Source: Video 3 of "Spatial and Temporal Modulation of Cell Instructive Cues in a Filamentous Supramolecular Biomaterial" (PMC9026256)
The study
The authors make a synthetic hydrogel of squaramide-based supramolecular filaments whose mechanics can be changed by UV light, which cross-links 1,2-dithiolane groups. They culture cells in it and study their shape and movement.

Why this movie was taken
It is the part of a 3-day culture before UV is applied. Human Hs578T breast cancer cells expressing mCherry-LifeAct (labels F-actin; presumably the magenta signal) are embedded in 3D in the gel SQ/10SQ-DT/10SQ-RGD (4.0 mM), which carries the integrin-binding RGD peptide. No UV was given (0 min). Single panel, confocal time-lapse, listed as covering 24–48 h of culture. The gel itself is not visible. Frame interval and scale bar length are not stated, and no clock is printed. The file seems to be a screen recording and may loop or repeat frames: its first and last frames are very similar.

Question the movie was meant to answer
How do the shape and position of cells inside the non-irradiated gel behave over this period?

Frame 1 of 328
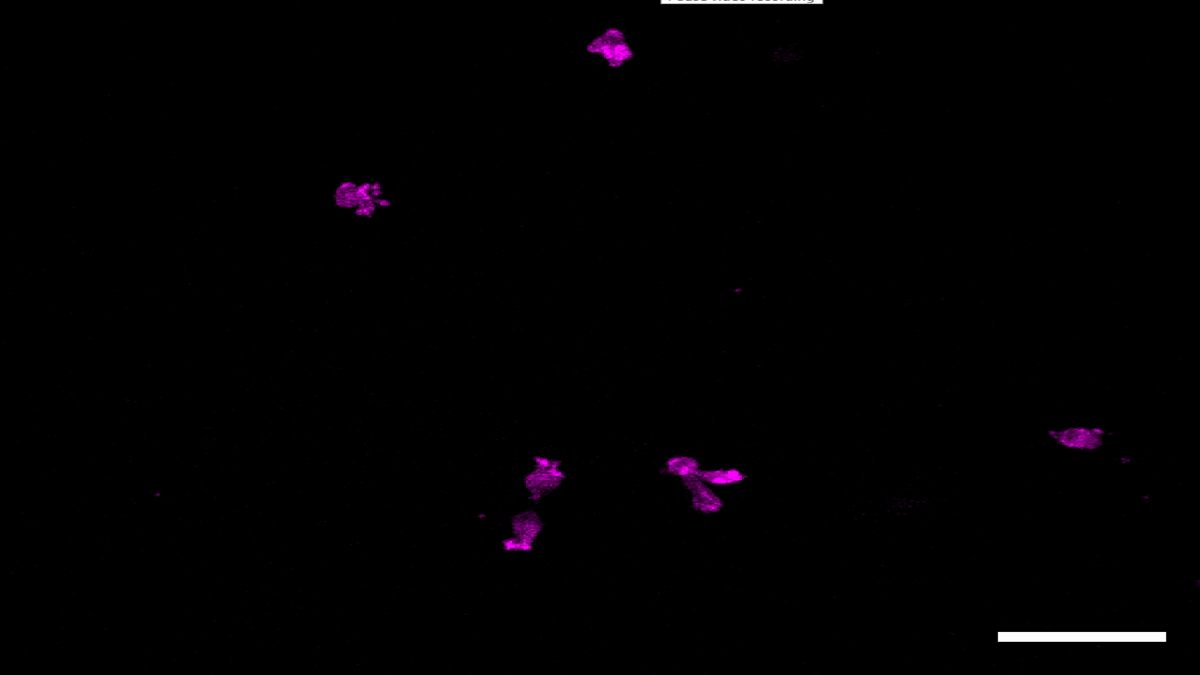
Hs578T cells are mesenchymal, invasive breast cancer cells that move by polymerising actin into protrusions, gripping their surroundings through integrins and pulling with actomyosin. Here they are embedded in a soft supramolecular gel whose squaramide filaments carry RGD, the peptide their integrins can bind. Because the filaments are held together by non-covalent bonds, a pushing or pulling cell can probably rearrange them without having to digest them. UV would cross-link the dithiolanes and restrict this, so the unirradiated gel filmed here gives the baseline: can the cells change shape and move? mCherry-LifeAct reports where F-actin is concentrated; the gel itself is unlabelled.

The few cells in this plane are sparse and already actively shaped rather than smooth spheres. Several are polarised, with a dim, rounded body and dense F-actin gathered in short knobs or lobes on one side, clearest in the cell with a cluster of small buds and in the lower cell of the neighbouring pair, which has a bright foot. These could be blebs or blunt, actin-driven protrusions; a single frame cannot tell which. Three lobes meet at a common point nearby, either touching cells or one branched cell. None shows the long, spindle-like spreading typical of this line on stiff, flat substrates.

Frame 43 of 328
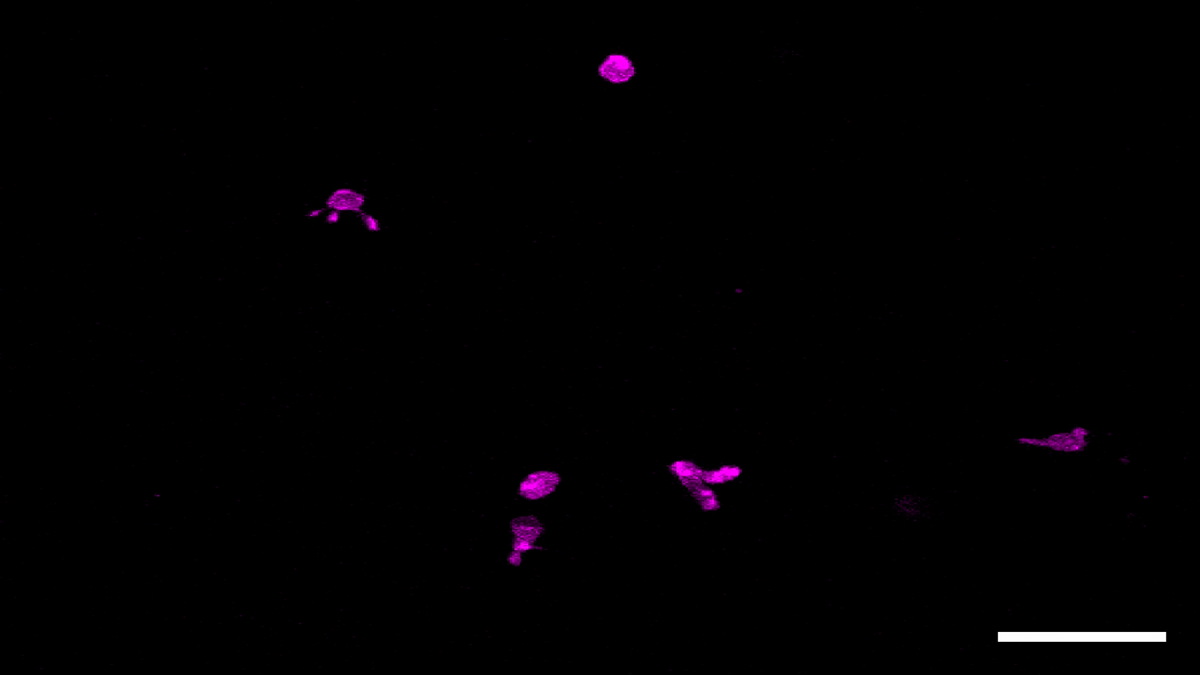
The cells are remodelling their actin protrusions much faster than they travel, so the unirradiated gel gives way enough for them to extend and retract. The budded cell has replaced its one-sided cluster with separate leg-like processes on another flank, with dense F-actin at their tips and faint necks, parts of which may lie out of plane. Simple blebs are usually broad and initially poor in actin, so these look more like actin-driven protrusions, perhaps squeezing between filaments or gripping RGD at their tips.

The cell at the far side has sent out a long, thin process and its body has shifted slightly the same way, as if pulled. The lower cell of the pair has drawn its foot into a stalk and knob, while its neighbour has lost its buds and become a smooth oval. The uppermost cell has shifted by over half its width and rounded up; retraction between protrusive bouts is likely, though early mitotic rounding is possible. The three-lobed group largely stays put.

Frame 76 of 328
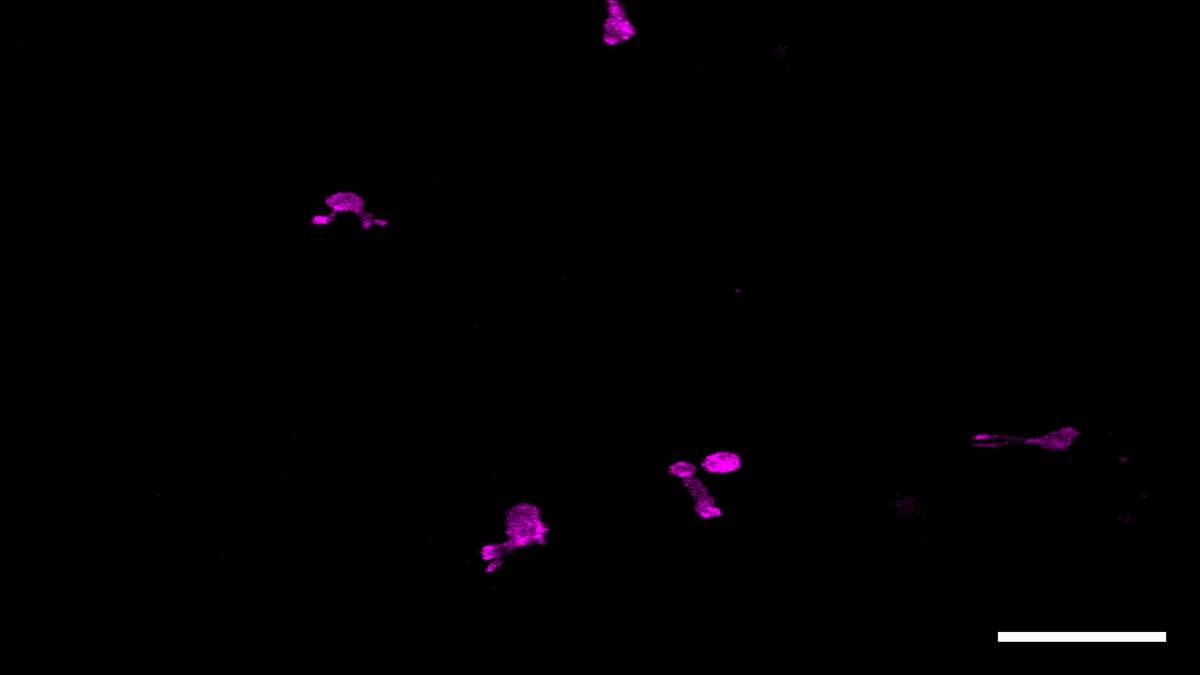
The uppermost cell's rounding was a pause in migration, not mitosis: it stayed round with only a brief bud, then pushed out a blunt actin-rich process and moved more than a body width along it. Such round-then-extend cycles suggest that actomyosin pulls the body up behind a protrusion that has found grip or space.

Protrusion does not always give travel. The far-side cell has lengthened its process into two thin prongs, one with a dense F-actin tip, while its body barely follows, and the budded cell keeps reshaping its legs in place. Their anchorage is probably too weak, or the gel around the body too confining.

The smooth oval cell closed on its lower neighbour and now overlaps it as one mass with a forked process; contact or stacking in depth is likelier than fusion. Conversely, one lobe of the trio has pulled away and rounded into an oval, so the trio was probably touching cells rather than one branched cell.

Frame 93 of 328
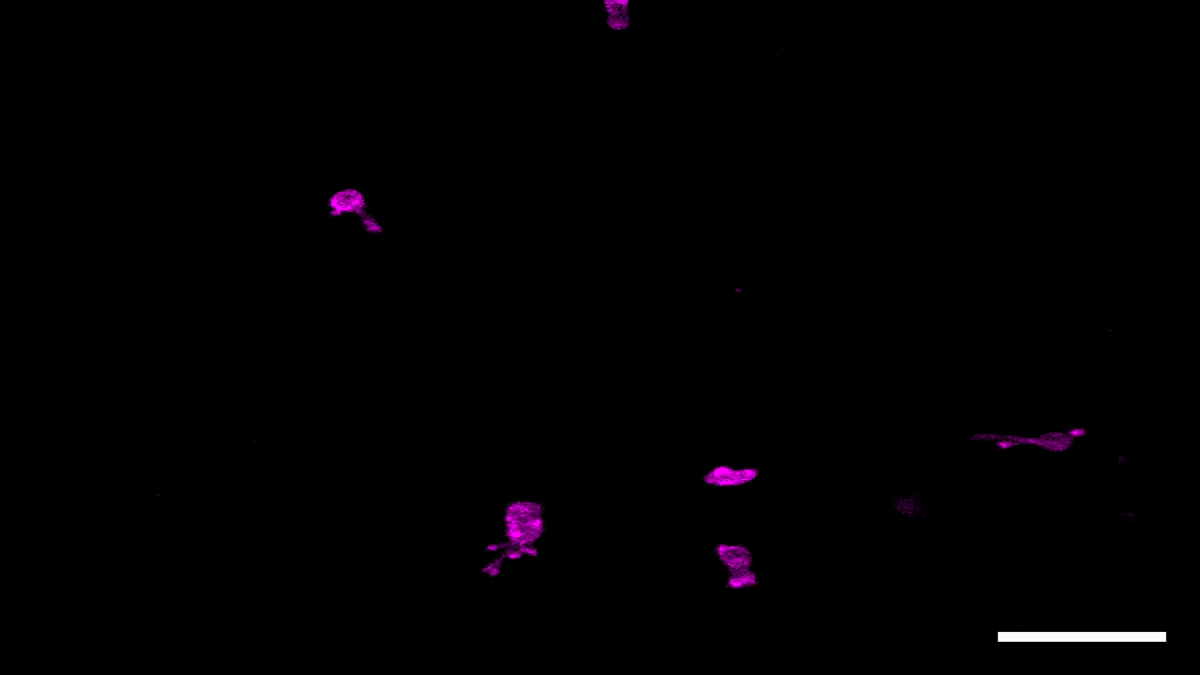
One cell completes a clear migration step here, showing that the unirradiated gel lets a whole body through when front and rear are coordinated. Of the former trio, the two lobes still joined prove to be a single dumbbell-shaped cell: its upper knob shrinks to a small F-actin-dense remnant and is drawn into the body, so the trio was two cells. That cell shortens, sends out a new foot away from its neighbour, and shifts its body that way, ending with dense F-actin at the leading foot. Rear contraction by actomyosin probably drives the withdrawal. The neighbouring oval stays smooth at first, then buds and stretches into a two-humped shape, apparently resuming protrusion.

Elsewhere, processes turn over without moving the body. The legged cell withdraws one leg and rounds up, the merged pair breaks its fork into several smaller buds, and the far-side cell shortens one prong while growing an actin-rich knob at its opposite pole. The uppermost cell continues out of the field.

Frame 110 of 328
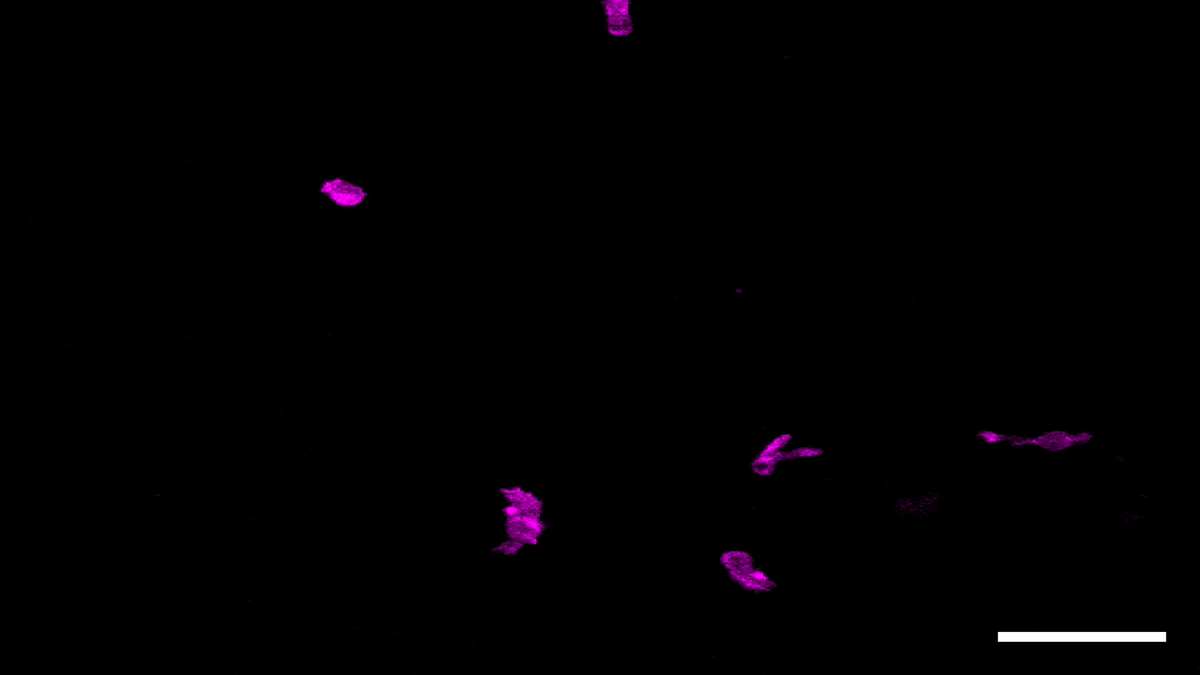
Two cells make real headway here, but neither keeps a single direction. The neighbour of the former dumbbell cell moves off by about a cell length: it shortens to a compact oval, pushes two F-actin-rich buds from its leading end and lengthens them into a V. Its body shrinks as the prongs grow and shifts toward them, probably because cytoplasm flows into two competing fronts, though part may have left the focal plane. The former dumbbell cell keeps the two or so cell widths it gained in its earlier step, but then loses its heading. It advances about half a width more, swings its foot sideways into a thin process, withdraws it, then slips back by roughly that half width and extends a new foot on another flank, perhaps because the latest grip yielded.

The legged cell retracts its last long process and becomes oval. The merged pair shortens its fork while new actin-rich buds form on other flanks, and the far-side cell reshapes both poles with its body almost fixed. The uppermost cell has stalled at the field edge rather than continuing out.

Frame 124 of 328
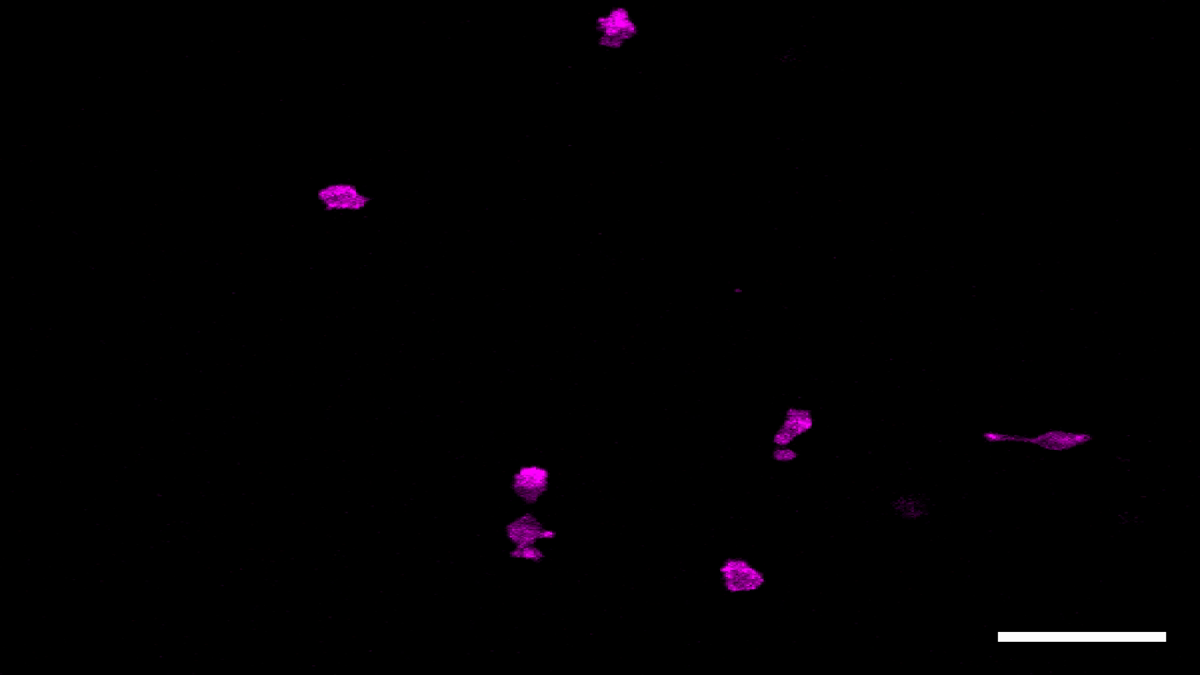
The pair comes apart into two intact cells, which confirms that they were touching or stacked rather than fused. The upper cell drops its ragged buds, shifts away from its partner and becomes a smooth pear with a dense F-actin cap on the far side. Since it moved toward the cap, the cap is probably a blunt front, but the cell then stays nearly still. Its partner loses its long process and makes short buds on other flanks.

The V-shaped cell settles the contest between its two fronts. One prong shortens while the other lengthens and gathers F-actin at its tip. After a pause, most of the visible cell mass moves up to that tip, leaving a small piece behind, perhaps joined out of plane. Probably one anchored front lets contraction pull the body through.

The former dumbbell cell withdraws its foot and rounds up, while the uppermost cell reverses, budding, back into the field. The far-side cell still hardly travels, though its process thins.

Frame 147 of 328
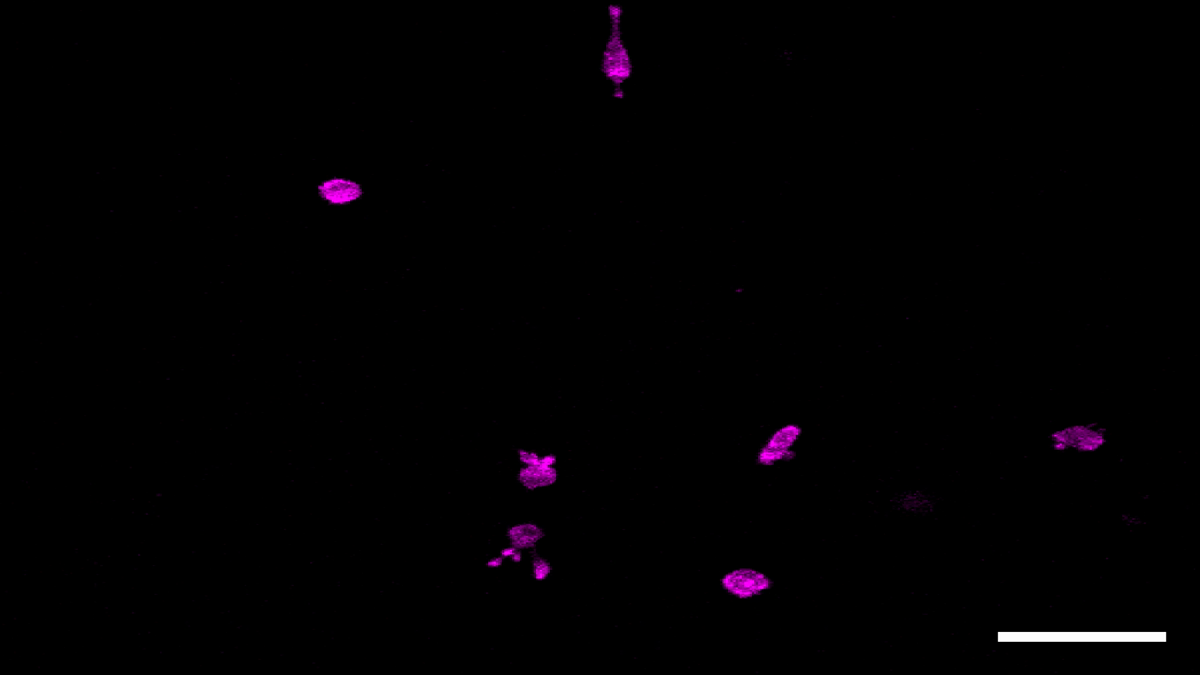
The cells again extend further than they travel, and two of them lose direction. The far-side cell finally gives up its long process, thinning and shortening it before withdrawing it completely, while its body shifts slightly the opposite way and becomes compact. The process ended up as a tail, so its tip probably lost its hold.

The V-shaped cell's small remnant was still attached: a faint thread links it to the body. The cell tries short buds at the opposite pole, retracts them, then slips back toward the remnant as a short rod. The recent step is thus partly undone, perhaps because the tail was the firmer anchor.

The upper cell of the separated pair turns its F-actin cap into forked buds and edges that way, supporting the cap as a front. Its partner replaces its buds with two actin-tipped legs. The centre of its body stays put, but the body loses about a third of its visible area as the legs grow while the cell's total signal hardly changes, so contents are probably passing into the legs. The uppermost cell moves inward and rounds up, then grows a new actin-tipped process back toward the field edge.

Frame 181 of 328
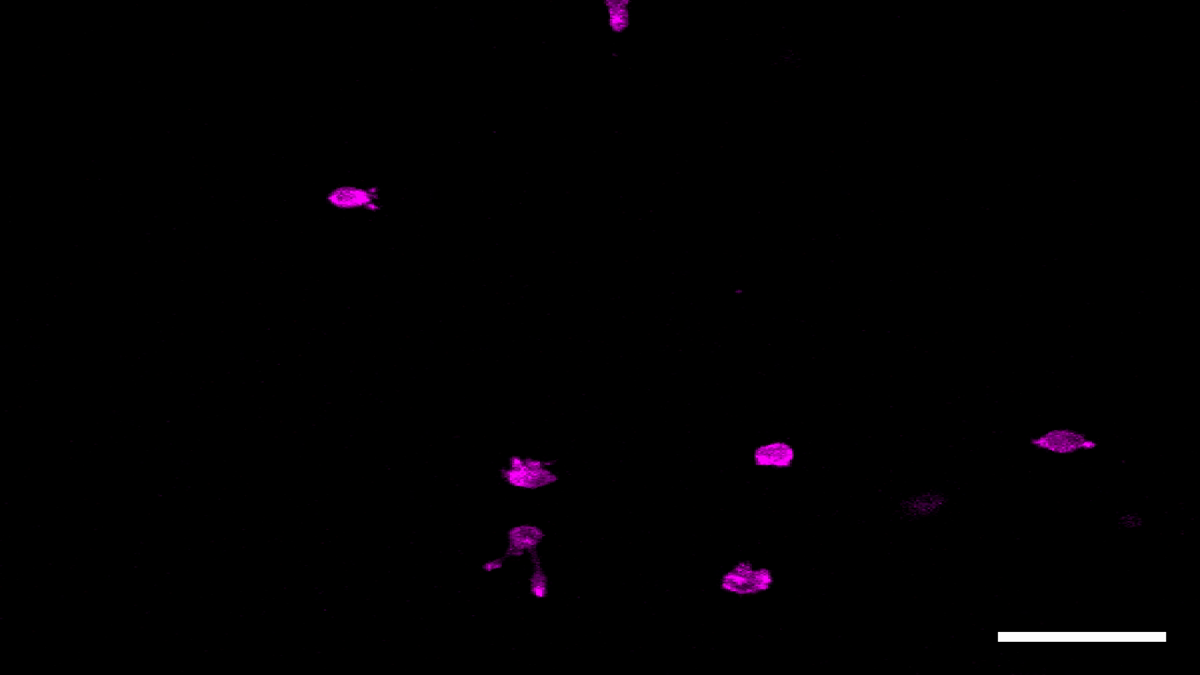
The cells show the whole range of outcomes here, from a completed migration step to stalled protrusions, so the gel permits passage but coordination within each cell probably decides who moves. The uppermost cell first stretches along its new process with a thin tail behind, then abruptly draws in the tail and shifts most of its body out of the field. A slow build-up followed by quick rear withdrawal suggests contraction against a firm front until the rear grip gave way.

The partner in the separated pair does the opposite: its two legs persist and one lengthens, with F-actin dense at the tip, yet its body stays put. The pair's upper cell and the former dumbbell cell replace their buds on different flanks, also with little travel. The far-side cell becomes a spindle with processes at both poles and drifts inward. The former V-shaped cell rounds up and stays compact apart from a brief foot, while the legged cell, long a smooth oval, buckles, then resumes protruding with two small prongs.

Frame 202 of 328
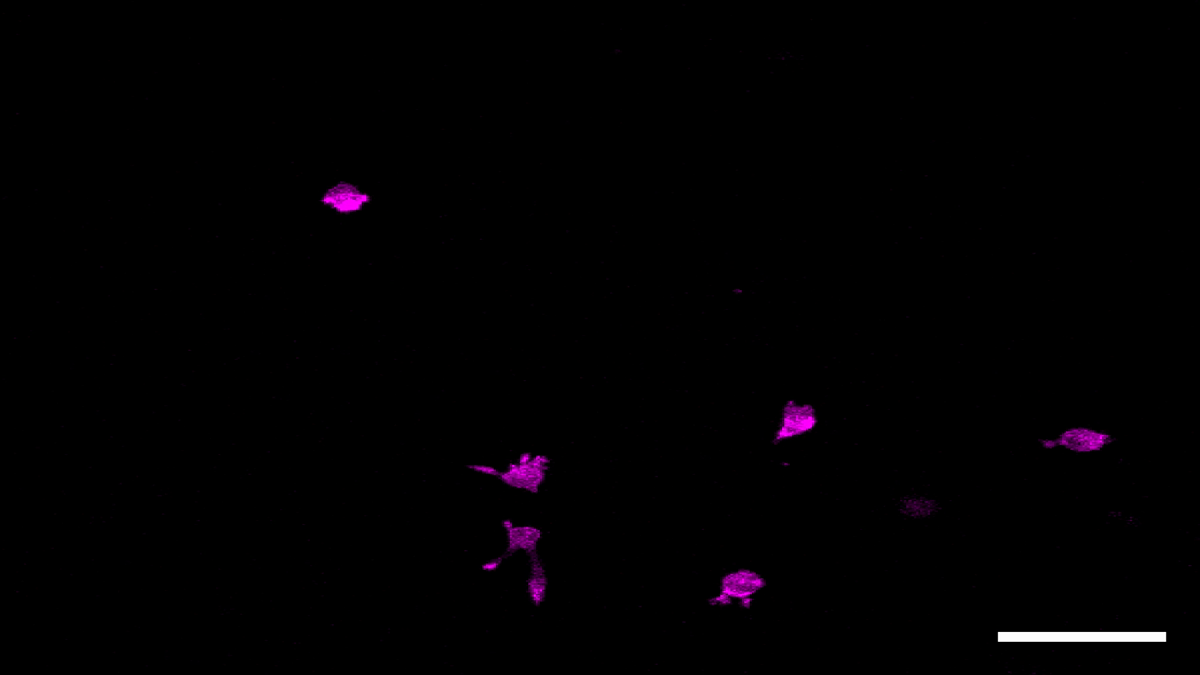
The former V-shaped cell breaks its long pause with a full migration step. It stays compact at first, then raises F-actin-rich lobes on one flank, stretches that way, and shifts its body by about a cell width within a few frames. It ends where it had been before it last slipped back, to within about a tenth of its width, so it is probably re-entering a space or a grip site it has used already. F-actin is now dense toward its tapered rear, consistent with actomyosin squeezing the body forward. A speck left in its wake may be a tail tip joined out of plane, or a shed fragment.

The separated pair again shows grip without travel. The upper cell extends a forked process that thins to a strand while new buds form elsewhere. Its partner keeps both legs and adds a bud at the opposite pole, perhaps held by opposing pulls.

The former dumbbell cell switches its buds to the opposite flank, where they persist, but hardly travels. The legged cell withdraws its prongs and concentrates F-actin along one side. The far-side cell shortens, then moves back outward trailing a thin process, undoing its inward drift. The uppermost cell leaves the field.

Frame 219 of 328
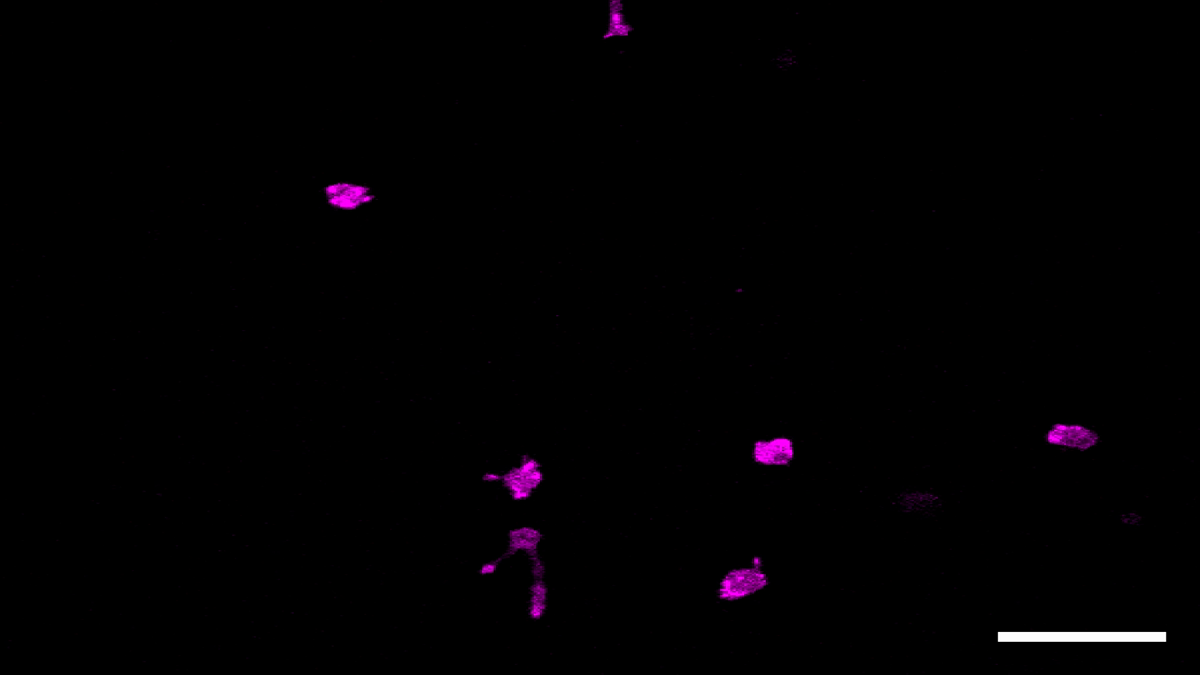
The former V-shaped cell reverses its last step, so even a full body shift is not a commitment to one direction in this gel. It rounds up, holds still as a compact, F-actin-rich ball, then abruptly stretches back the way it came and rounds up about a cell width away, almost exactly in the place it left. What I called its tapered rear has thus become the front. The cell now seems to be going back and forth between two sites rather than exploring new gel, perhaps because it has already opened or gripped both. The speck it left lay close to this return path, so it may mark a retained attachment, though a detached fragment remains possible.

The partner in the separated pair keeps both legs and its body centre stays put, but the longer leg extends by about a third of a cell width and gains roughly as much F-actin signal as the body loses. Contents have probably begun to move that way, so the opposing pulls I proposed are no longer equal. The former dumbbell cell stretches briefly between both poles, then moves its buds to the opposite flank without travelling. The far-side cell absorbs its processes and edges inward, with F-actin concentrated at its inner pole. An actin-rich, splayed foot on a stalk enters the field, probably the uppermost cell probing back.

